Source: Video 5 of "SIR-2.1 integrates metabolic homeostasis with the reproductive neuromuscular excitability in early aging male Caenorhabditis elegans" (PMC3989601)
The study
The authors compare wild-type males with sir-2.1(0) null males, which lack a NAD+-dependent histone deacetylase that regulates metabolism. They test mating, the excitability of the circuits used for copulation, and metabolism over the first days of adulthood.

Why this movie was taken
It shows a 2-day-old sir-2.1(0) male with a paralysed hermaphrodite; Video 4 is the wild-type counterpart. The male's sex muscles express G-CaMP3 (brighter when calcium rises) and DsRed (not a calcium sensor), recorded simultaneously. The hermaphrodite also carries DsRed. The authors measured calcium in the spicule-associated dorsal protractor and anal depressor muscles, but no structure is labelled in the frames. Two side-by-side pseudo-coloured panels show the same field, presumably the two channels; which is which is not labelled. Colour appears to run from blue (low) to red (high). The printed clock runs from 2 min 53.7 s to 3 min 28.4 s, about 0.2 s per distinct frame. No scale bar.

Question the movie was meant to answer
How does the calcium signal in the male's sex muscles behave over time during mating?

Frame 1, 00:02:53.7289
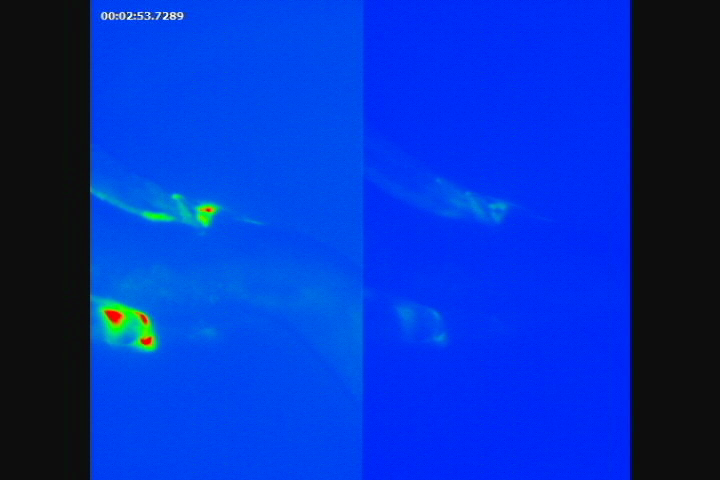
The system is a copulating pair: a male and a paralysed hermaphrodite, so any active mating movement must come from the male. In C. elegans mating generally, the male presses his tail against his partner, scans backward for the vulva and then prods it with his paired spicules. Sensory and motor neurons there drive rhythmic contractions of the protractors and the sex-remodelled anal depressor, and prolonged protractor contraction extends the spicules at insertion. Calcium entering these muscles triggers contraction, so G-CaMP3 reports their activation, while DsRed helps separate calcium changes from movement and focus.

The first panel is probably G-CaMP3 and the second DsRed, the order used in another mating study of this kind (PMC4103683). Along the outer edge of the broad, faint body, presumably the hermaphrodite, lies a narrow labelled tail. A long strip, oblique bands and a compact end stand out in it, and a thin extension continues beyond. These are probably the male's sex muscles, starting at a moderate G-CaMP3 level.

On the far side of the partner a ring-like cluster is far brighter in the presumed G-CaMP3 panel than in DsRed. A partner carrying only DsRed should not do that, so the cluster more likely belongs to a sensor-carrying male, perhaps another part of the same animal. One frame cannot establish the mating step.

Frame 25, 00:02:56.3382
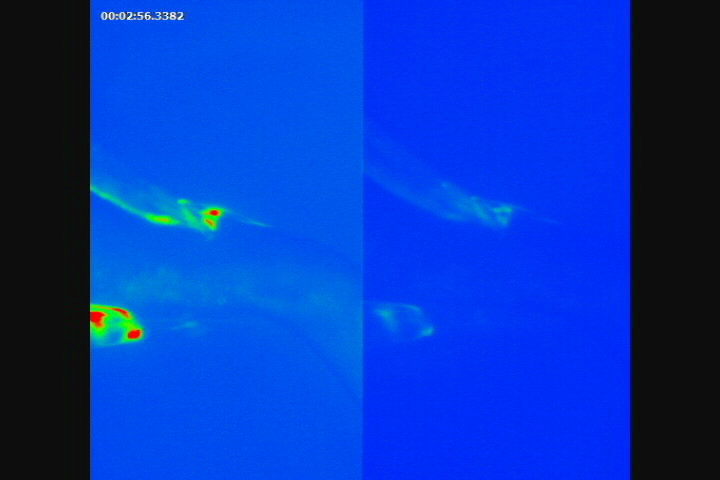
The male makes a short backward step along his partner without a clear calcium surge in his spicule muscles. Until about 2:54.9 he holds roughly steady. By 2:55.3 his tail has slid toward its thin tip while the bright cluster on the partner's far side slides the opposite way, and by 2:56.3 both have partly slipped back. In C. elegans generally a male scans tail-first for the vulva, so the step fits that direction, but it is too brief to establish scanning.

The cluster and the faint streak ahead of it move as one unit, opposite to the tail. A single male curled around his partner would do this when his body slides backward along its own length, so the cluster is probably in his head, though a second animal is not excluded. The partner's inner tissue shifts only slightly.

The muscles' G-CaMP3 signal relative to DsRed rises only about 15% during the step, within the roughly 20% that focus and motion can produce in such recordings (PMC3499252). Both panels, background included, brighten at the end. Sustained protraction is therefore not evident, and body-wall or other unlabelled muscles probably drove the shift.

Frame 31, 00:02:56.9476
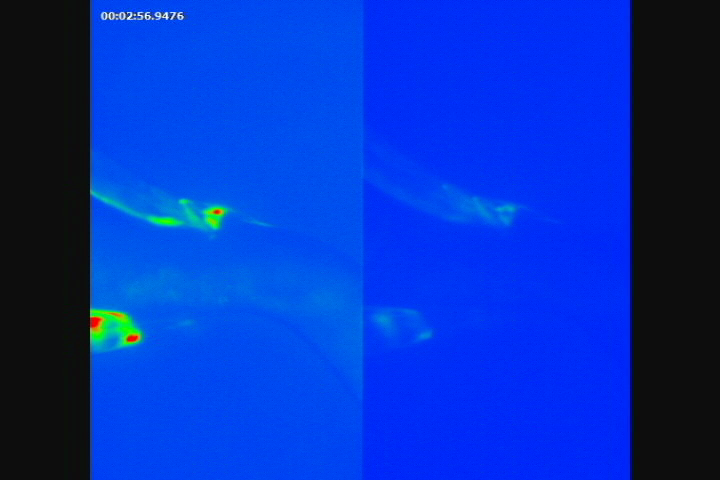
The male has paused. His tail stays in place against his partner and his spicule muscles remain near their starting calcium level after the brief step. The strip, oblique bands and compact end keep their lengths and spacing, so no muscle visibly shortens and there is no sign of a prod or protraction. The group dims slightly in both the presumed G-CaMP3 and DsRed panels, and the background falls too, which reverses the earlier brightening and fits illumination better than falling calcium.

The cluster on the partner's far side, probably in the male's head, also nearly stops. Tail and cluster pausing together is what one continuous body would show, and supports reading the opposed slide as the male moving along his own axis. With the tail still and the calcium level unchanged, nothing here indicates that he has found the vulva. He may simply be resting between backward steps, though that is a guess.

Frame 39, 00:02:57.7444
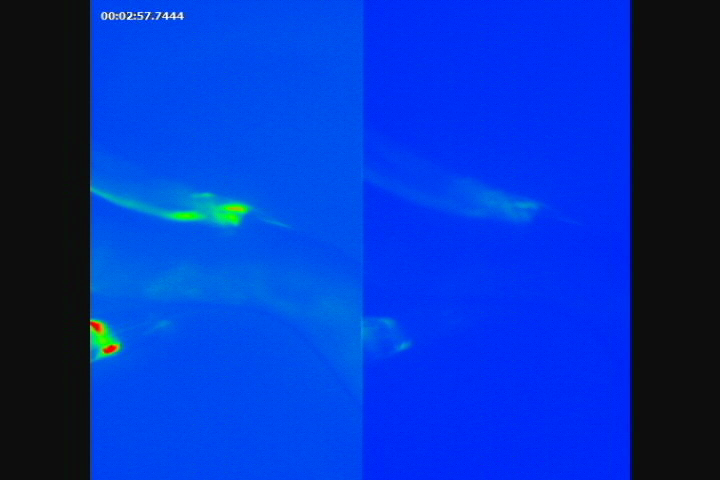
The male backs up again without recruiting the spicule muscles in a detectable way. After holding position until about 2:57.3, his tail advances toward its tip by 2:57.5 while the cluster on the partner's far side slips the other way in the same 0.2 s. The tail then continues, but now the partner's inner tissue moves with it by nearly as much, so this later part is mostly the pair being carried along.

The opposed slide is again what a backward-moving male curled around his partner would show at his two ends, and it is compatible with scanning driven by body muscles outside the labelled set. The faint streak travels with the cluster and leads it, as the nose would lead the head, though that identity remains an inference.

The presumed G-CaMP3 signal of the strip, oblique bands and compact end does not rise relative to DsRed, so the protractors and anal depressor probably stay near their starting level. The oblique band seems to flatten, but it had recovered its shape between two smeared frames, which points to motion rather than contraction.

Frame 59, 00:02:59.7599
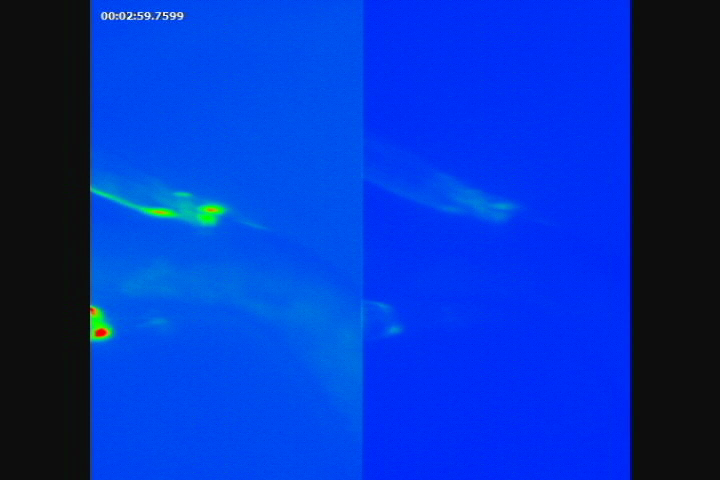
The male makes a fast out-and-back stroke along his partner, and his spicule muscles still show no clear calcium rise. From 2:57.9 to 2:58.4 the far-side cluster advances while the tail barely shifts, as if he moves his head alone. The tail then edges backward, jumps farther toward its tip by about 2:59.15 and is pulled back within the next 0.2 s. The cluster withdraws and returns in the opposite sense in the same two steps. The partner's inner tissue moves much less, so this stroke is relative sliding by the male, not drag.

Both ends of one body reversing together fits a male sliding back and forth along his own axis, probably by body-wall bending. Such reversals are compatible with searching over a small stretch of cuticle, though no vulva is visible. After 2:59.4 everything, including the partner's inner tissue, is displaced the same way, as expected if the pair is dragged or the stage recentred.

The compact end loses its bright peak while it is smeared and DsRed shows the same smearing. Over a wider area, G-CaMP3 relative to DsRed stays near its starting value, so motion explains this better than relaxation.

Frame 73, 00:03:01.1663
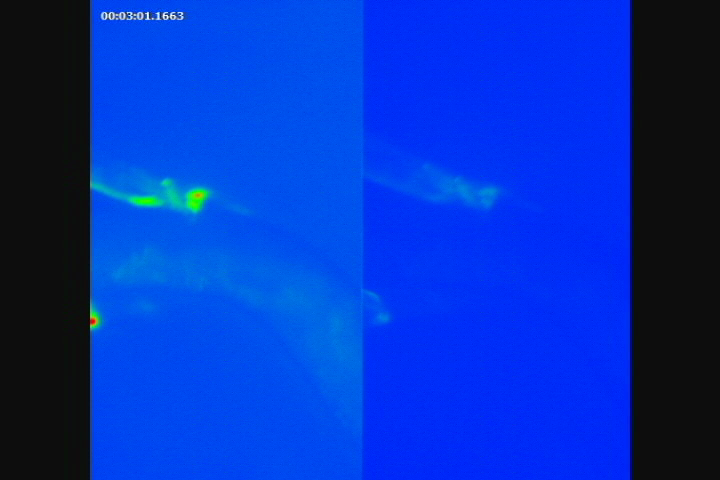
The male almost stops moving along his partner, and the spicule-associated muscles stay near their starting calcium level. In the first 0.2 s his tail and the partner's inner tissue are carried the same way, with the tail slipping only slightly toward his own head. From 2:59.96 to about 3:01.2 tail and partner keep nearly the same relative position. The later sideways shift is shared by both animals, so it reflects dragging of the pair or stage movement, not a male step.

As the tail settles, the compact end regains its bright peak and the oblique band sharpens. The DsRed panel sharpens too, so the lost and regained peak was motion blur, not a calcium pulse. G-CaMP3 relative to DsRed stays level.

A pause of more than a second without calcium entry argues that stopping alone does not trigger sustained protraction here, though weak, brief prods could be missed. The far-side cluster, probably in the male's head, is partly leaving the field, so its lost signal says nothing about calcium.

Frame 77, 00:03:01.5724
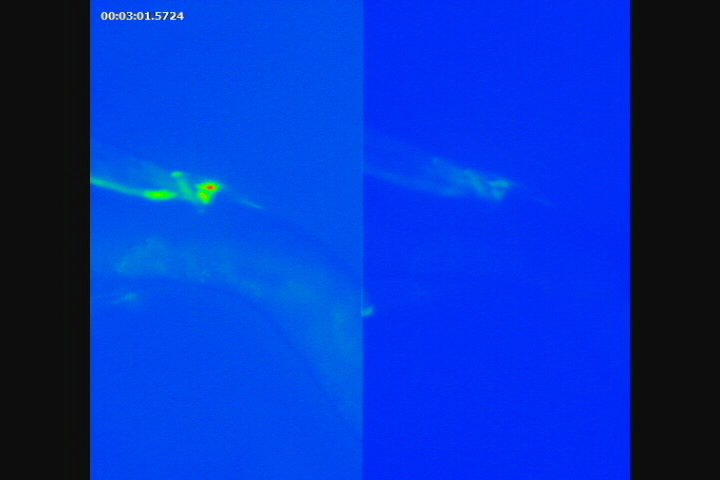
The male steps backward again, and the spicule-associated muscles still show no detectable recruitment. His tail advances toward its tip through both 0.2 s steps while the far-side cluster and its streak slip the opposite way. The partner's inner tissue shifts much less, so stage movement cannot explain the opposed sliding. It resembles the movement near 2:55, and the male sliding backward along his own curled body remains the simplest account.

The strip, oblique band and compact end keep their arrangement, with no clear shortening. Their presumed G-CaMP3 signal does not rise relative to DsRed, so whatever drives this step lies outside the protractors and anal depressor, probably in the body wall. The far-side cluster is now almost out of view, so its calcium cannot be followed.

The thin extension beyond the compact end is not a drawn-out tail tip, because adult male tails are blunt and fanned whereas hermaphrodite tails are whip-like. It is probably an edge of the fan or a ray seen side-on.

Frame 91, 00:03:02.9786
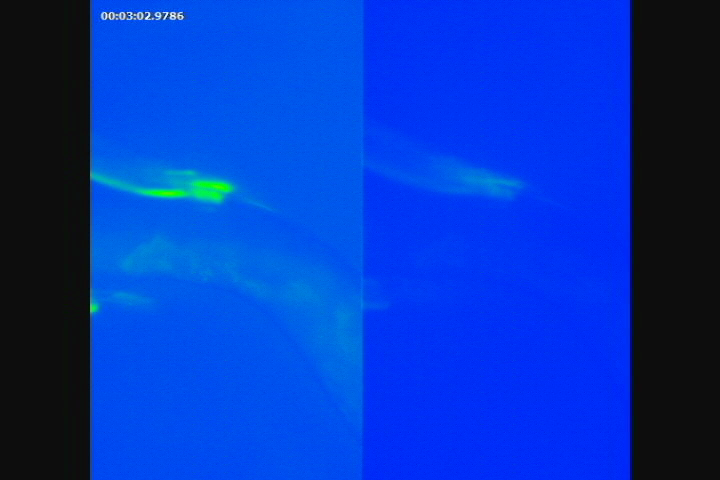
The male keeps backing, pauses briefly and then makes a rapid stroke along his partner, again without detectable recruitment of the spicule-associated muscles. His tail moves toward its tip until about 3:01.9, holds for roughly 0.4 s and backs once more by 3:02.57. By 3:02.8 it has jumped forward by more than the length of the compact end, while the cluster on the partner's far side, probably his head, pushes back into view. Within the next 0.2 s tail and cluster reverse together. The partner's inner tissue barely moves, so the stroke is neither stage motion nor dragging.

Head and tail moving in step fits active sliding of one continuous body. A quick reversal of this kind could recentre the tail over a site it has just passed, but the vulva is not visible, so this is a guess.

The oblique band and compact end smear along the stroke in both panels, so their elongation and lost peak are motion blur, not contraction. The presumed G-CaMP3 signal does not surge relative to DsRed. Sustained protraction is not evident, though a brief prod could be hidden by the blur.

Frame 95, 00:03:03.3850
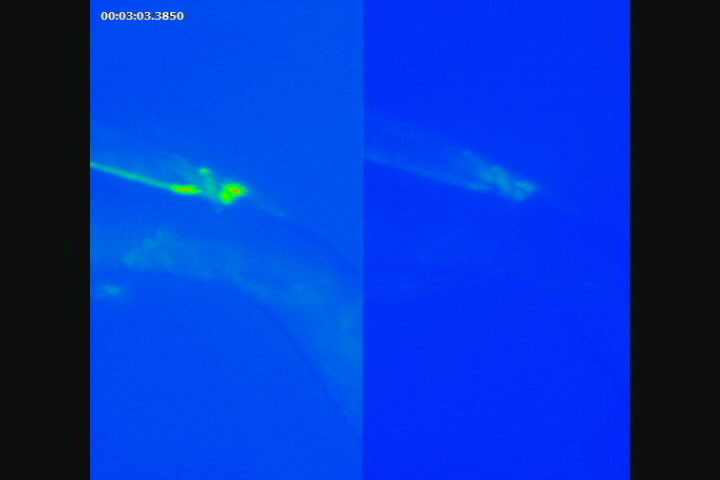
The male finishes his rapid stroke and settles, and the spicule-associated muscles still show no detectable calcium transient. His tail completes its return toward its tip, mostly in the first 0.2 s, while the streak on the partner's far side slips the opposite way. The tail then slows and is about as far back along his partner as before the stroke. The partner's inner tissue shifts little along its axis, so this is again the male sliding along her.

The long strip straightens as its far end swings away from the partner and the compact end stays near its level. This suggests a relaxing body bend, probably set by body-wall muscles, although tilt could contribute.

As motion slows, the oblique band and two-lobed compact end sharpen in both panels. The compact end's presumed G-CaMP3 signal stays near its starting level relative to DsRed, so activation has not begun. The far-side cluster has left the field, so any activity there cannot be judged.

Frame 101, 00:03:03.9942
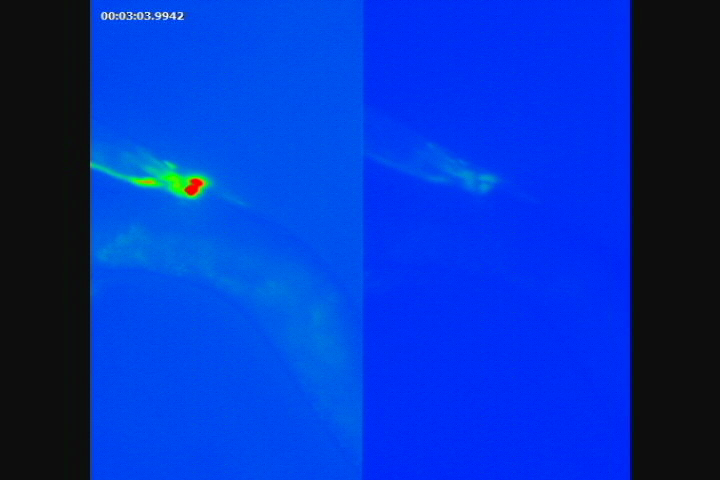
The male's spicule-associated muscles activate: a calcium rise is visible by 3:03.8 and grows through 3:03.99. The compact end at the tail brightens strongly and reaches the top of the display, and the oblique bands between it and the strip light up. The same muscles stay nearly level in the second panel. The compact end and oblique bands each at least double relative to that panel in about 0.6 s, far above what focus or motion produces, and the partner's tissue and the background barely change. This selective rise supports the first panel as G-CaMP3, the second as DsRed, and the narrow tail as the male's.

The rise follows the end of the rapid stroke, as the tail is shifted toward the male's own head. The partner's inner tissue shares most of that shift, so drag or stage motion dominates it. In other C. elegans work such calcium rises accompany prodding and peak at spicule penetration (PMC5295609, PMC4103683). The muscles do not clearly shorten here, and neither the vulva nor spicule insertion is visible, so which step triggered the rise is not shown.

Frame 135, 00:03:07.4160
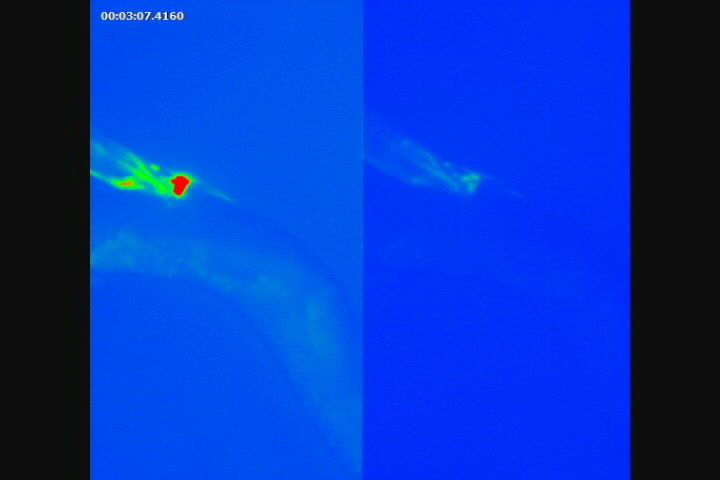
The spicule-associated muscles hold their calcium high for the whole 3.4 s, so this is a sustained activation, not one brief twitch. The G-CaMP3 signal stays at the top of the display in the compact end and is clearly raised in the oblique bands and strip, while DsRed changes little. The muscles do not follow one course: the oblique bands peak near 3:04.2 and then ease, whereas the strip stays near its maximum. That suggests unequal drive or clearance between muscles, although a small change in tail shape contributes.

As the signal builds, the tail slips toward the male's own head until about 3:04.9, moving several times farther than his partner. He then holds his place apart from a small backward step near 3:06.8. The long searching strokes have stopped. In other C. elegans work a male at the vulva prods in place at 7–11 Hz (PMC3499252), and prolonged protractor contraction accompanies insertion. Either could fit, since sampling every 0.2 s and slow sensor decay would merge such prods into a plateau.

The compact end becomes more upright in both panels, which suggests a tilt or change in muscle shape. No clear shortening or spicule insertion is visible.

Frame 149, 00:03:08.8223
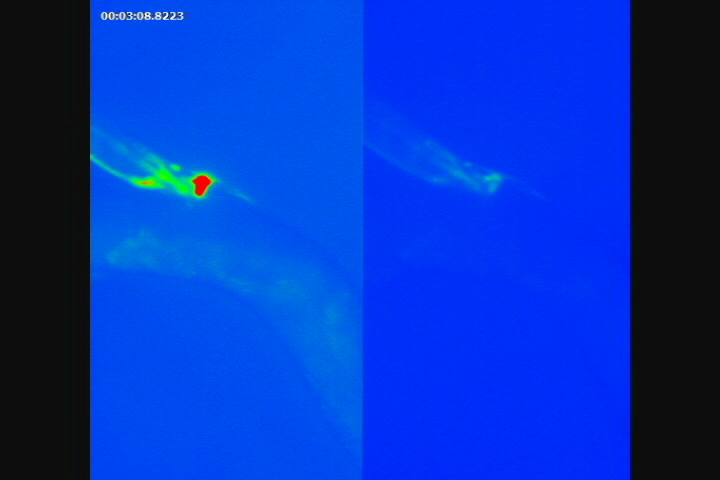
The spicule-associated muscles keep their calcium high, extending the probable sustained activation to about 5 s. In the presumed G-CaMP3 panel, the compact end stays at the top of the display range and the oblique band and strip remain elevated, while the presumed DsRed signal changes little. The strip's small hotspot weakens slightly, but this is too slight to call relaxation, and decline in the compact end could be masked by saturation.

The tail muscles and the broad body's inner patch shift together by nearly the same distance, so the tail is not scanning; drag or stage motion carries the pair. The male therefore probably remains held at one site on his partner, unlike during the earlier sliding. Continued neural and muscle excitation could be maintaining the calcium, either through merged rapid prods or tonic protractor contraction. The muscle group keeps its length and arrangement, and no spicule is visible, so insertion remains unproven.

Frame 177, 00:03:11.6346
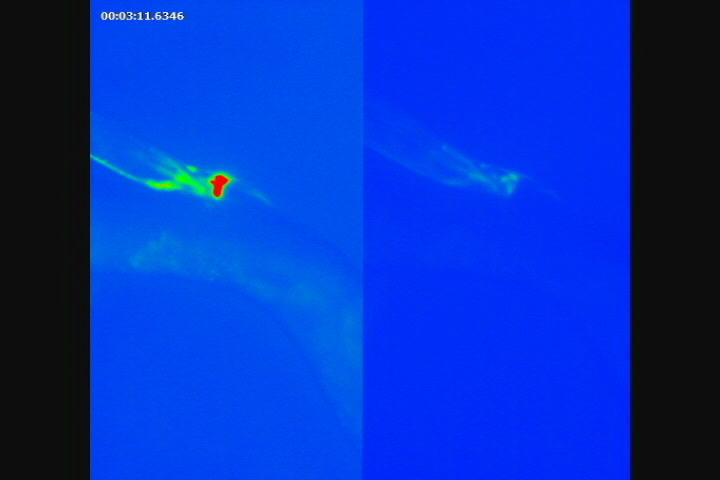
The compact muscle at the male's tail end remains strongly activated, so its calcium elevation has lasted nearly 8 s, but the strip is now losing calcium. The strip's G-CaMP3 signal falls by about a quarter while its DsRed stays nearly level, which removes close to half of its rise above the level before activation. The oblique bands stay roughly level relative to DsRed. The compact end stays at the top of the display; its saturated area narrows slightly, and clipping would hide a modest fall there. A decline confined to one muscle argues against bleaching or focus as the cause and suggests that these muscles are driven, or clear their calcium, separately.

The tail and the partner's inner tissue drift together at nearly the same pace, so the male keeps his place. In other work sex-muscle calcium peaks as the spicules penetrate and then eases slightly before ejaculation (PMC4103683). The partial easing here would be compatible, but no penetration or sperm transfer is visible. Persistence in the compact end favours continuing drive from the copulation circuit or slow calcium clearance. Nothing here shows which of these is affected by losing SIR-2.1.

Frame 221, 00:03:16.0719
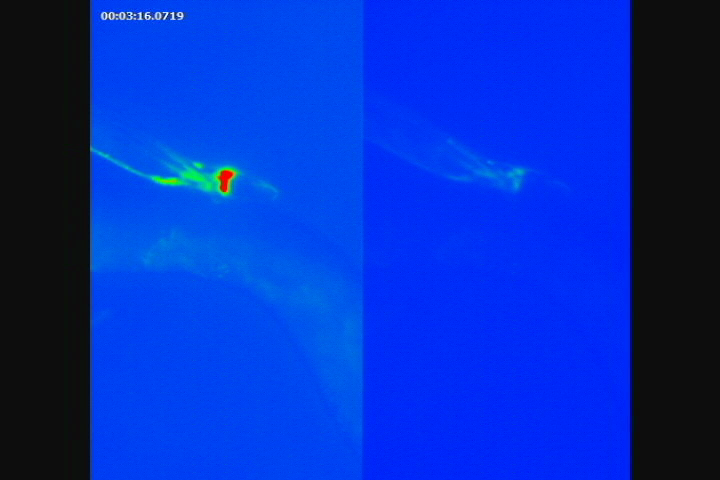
The compact muscle at the tail end stays strongly activated, taking its calcium plateau to about 12 s. It remains at the top of the G-CaMP3 display while DsRed stays low, so modest changes within it are still hidden. The strip's decline slows and levels off by about 3:12.5, still above its level before activation. Its hotspot goes on dimming, but its DsRed dims by nearly as much, so most of that late fading is probably focus or bleaching, not calcium. The oblique bands stay level relative to DsRed. The muscles have thus settled into a steady, unequal pattern of excitation instead of switching off.

The tail drifts slowly with the partner's inner tissue, so the male probably keeps his place. Maintained circuit drive, or muscle that clears calcium slowly, would explain this, and tonic protraction or merged prods remain possible.

The thin extension beyond the compact end develops a hooked tip toward the partner by 3:13.0 and keeps it until about 3:15.3 before it blurs. Its reach barely changes, so a small tilt or bend is more likely than movement of a spicule. Insertion remains unproven.

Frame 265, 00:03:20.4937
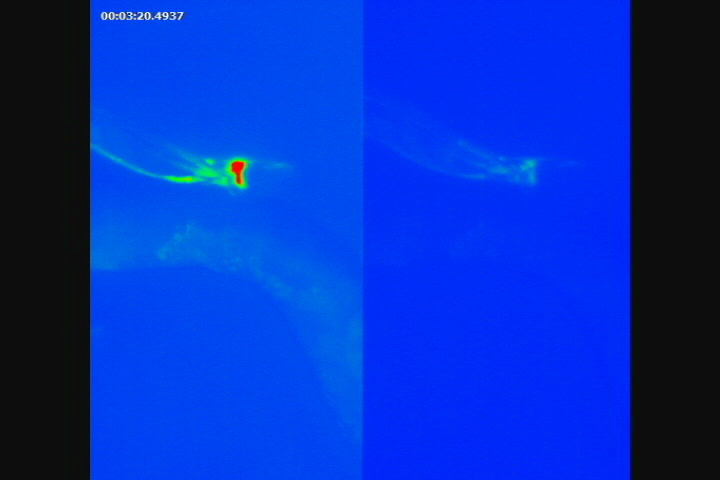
The spicule-associated muscles remain strongly activated, extending the probable calcium plateau to about 17 s. In the presumed G-CaMP3 panel the compact end stays at the top of the display range, and the strip and oblique band stay elevated while presumed DsRed changes little. The strip's hotspot flickers and ends slightly weaker, and the saturated area narrows as the compact end changes shape in both panels, so tilt explains this at least as well as falling calcium.

The tail muscles and the partner's inner patch again drift almost together, so the male probably holds his place. Within that hold, his tail end tips slightly away from her: the hooked tapering extension blurs near 3:18.3, then lies straighter and no longer points toward her. The muscles keep their length, which suggests a small tail bend or roll. Because the extension swings freely, it is unlikely to be a spicule anchored in the vulva. Maintained circuit drive or slow calcium clearance could sustain the plateau, but it does not establish insertion.

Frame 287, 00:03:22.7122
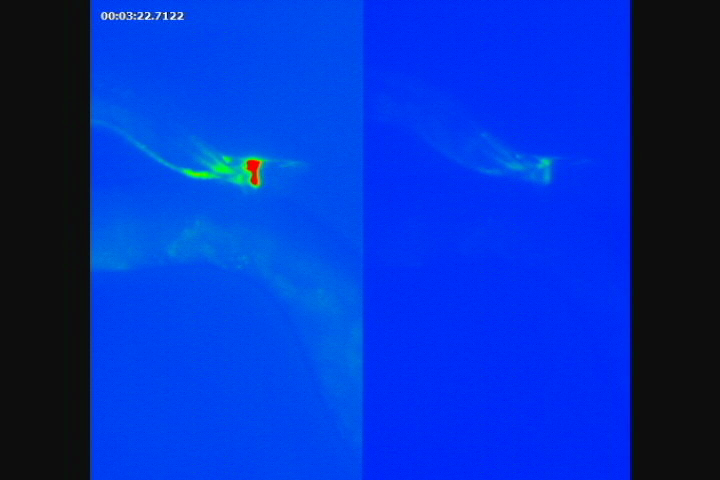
The male arches his body away from his partner and slides his tail slightly backward while the compact muscle stays strongly activated, taking its calcium plateau to about 19 s. The compact end remains at the top of the G-CaMP3 display and the oblique bands stay raised relative to DsRed. The strip has now lost most of its earlier rise and is only a little above its level before activation.

The tail holds position until about 3:21.1, then moves toward its tip, fastest up to 3:21.9, going roughly twice as far as the partner's inner tissue. Drag or stage motion therefore explains only part of the shift. The body in front of the tail arches away while the muscle group keeps its length and the tail stays against her edge, so body-wall bending is probably pushing the tail along. In other C. elegans work males progressively adopt an arched posture while prodding at the vulva and keep it through insertion, and more rarely while scanning (PMC3499252). The arch is therefore compatible with continued mating effort and need not mean he is losing his site. No spicule is visible, and a pivot or roll could produce part of the slide.

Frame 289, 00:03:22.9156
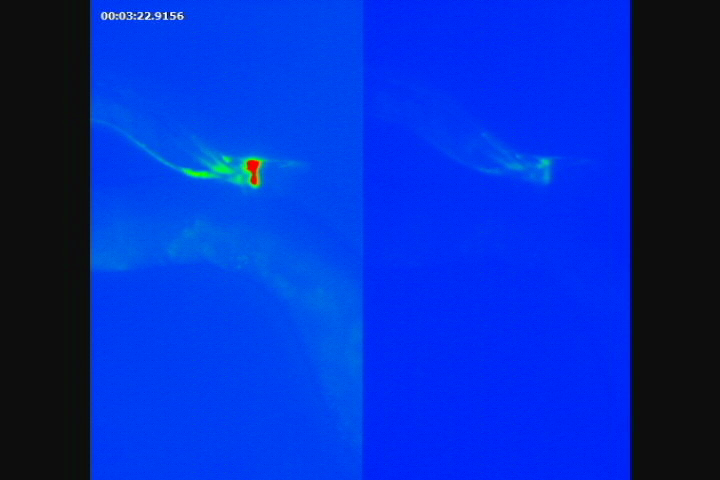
The spicule-associated muscles stay strongly activated, and the slide of the tail has stopped, at least for this 0.2 s. The compact end, oblique band and strip keep their positions relative to the partner's inner patch, and the body in front of the tail holds its arch. The body-wall bend that probably pushed the tail along is therefore being held, neither relaxing nor deepening, and the small slide looks more like a limited readjustment than the start of renewed scanning.

In the presumed G-CaMP3 panel the compact end remains at the top of the display range, although its saturated area narrows slightly at the waist. The partner's body and the presumed DsRed signal dim slightly too, so a small change in focus or illumination explains this better than falling calcium. The plateau thus outlasts the slide, which suggests that the drive to these muscles, or their slow calcium clearance, was not reset by the movement.

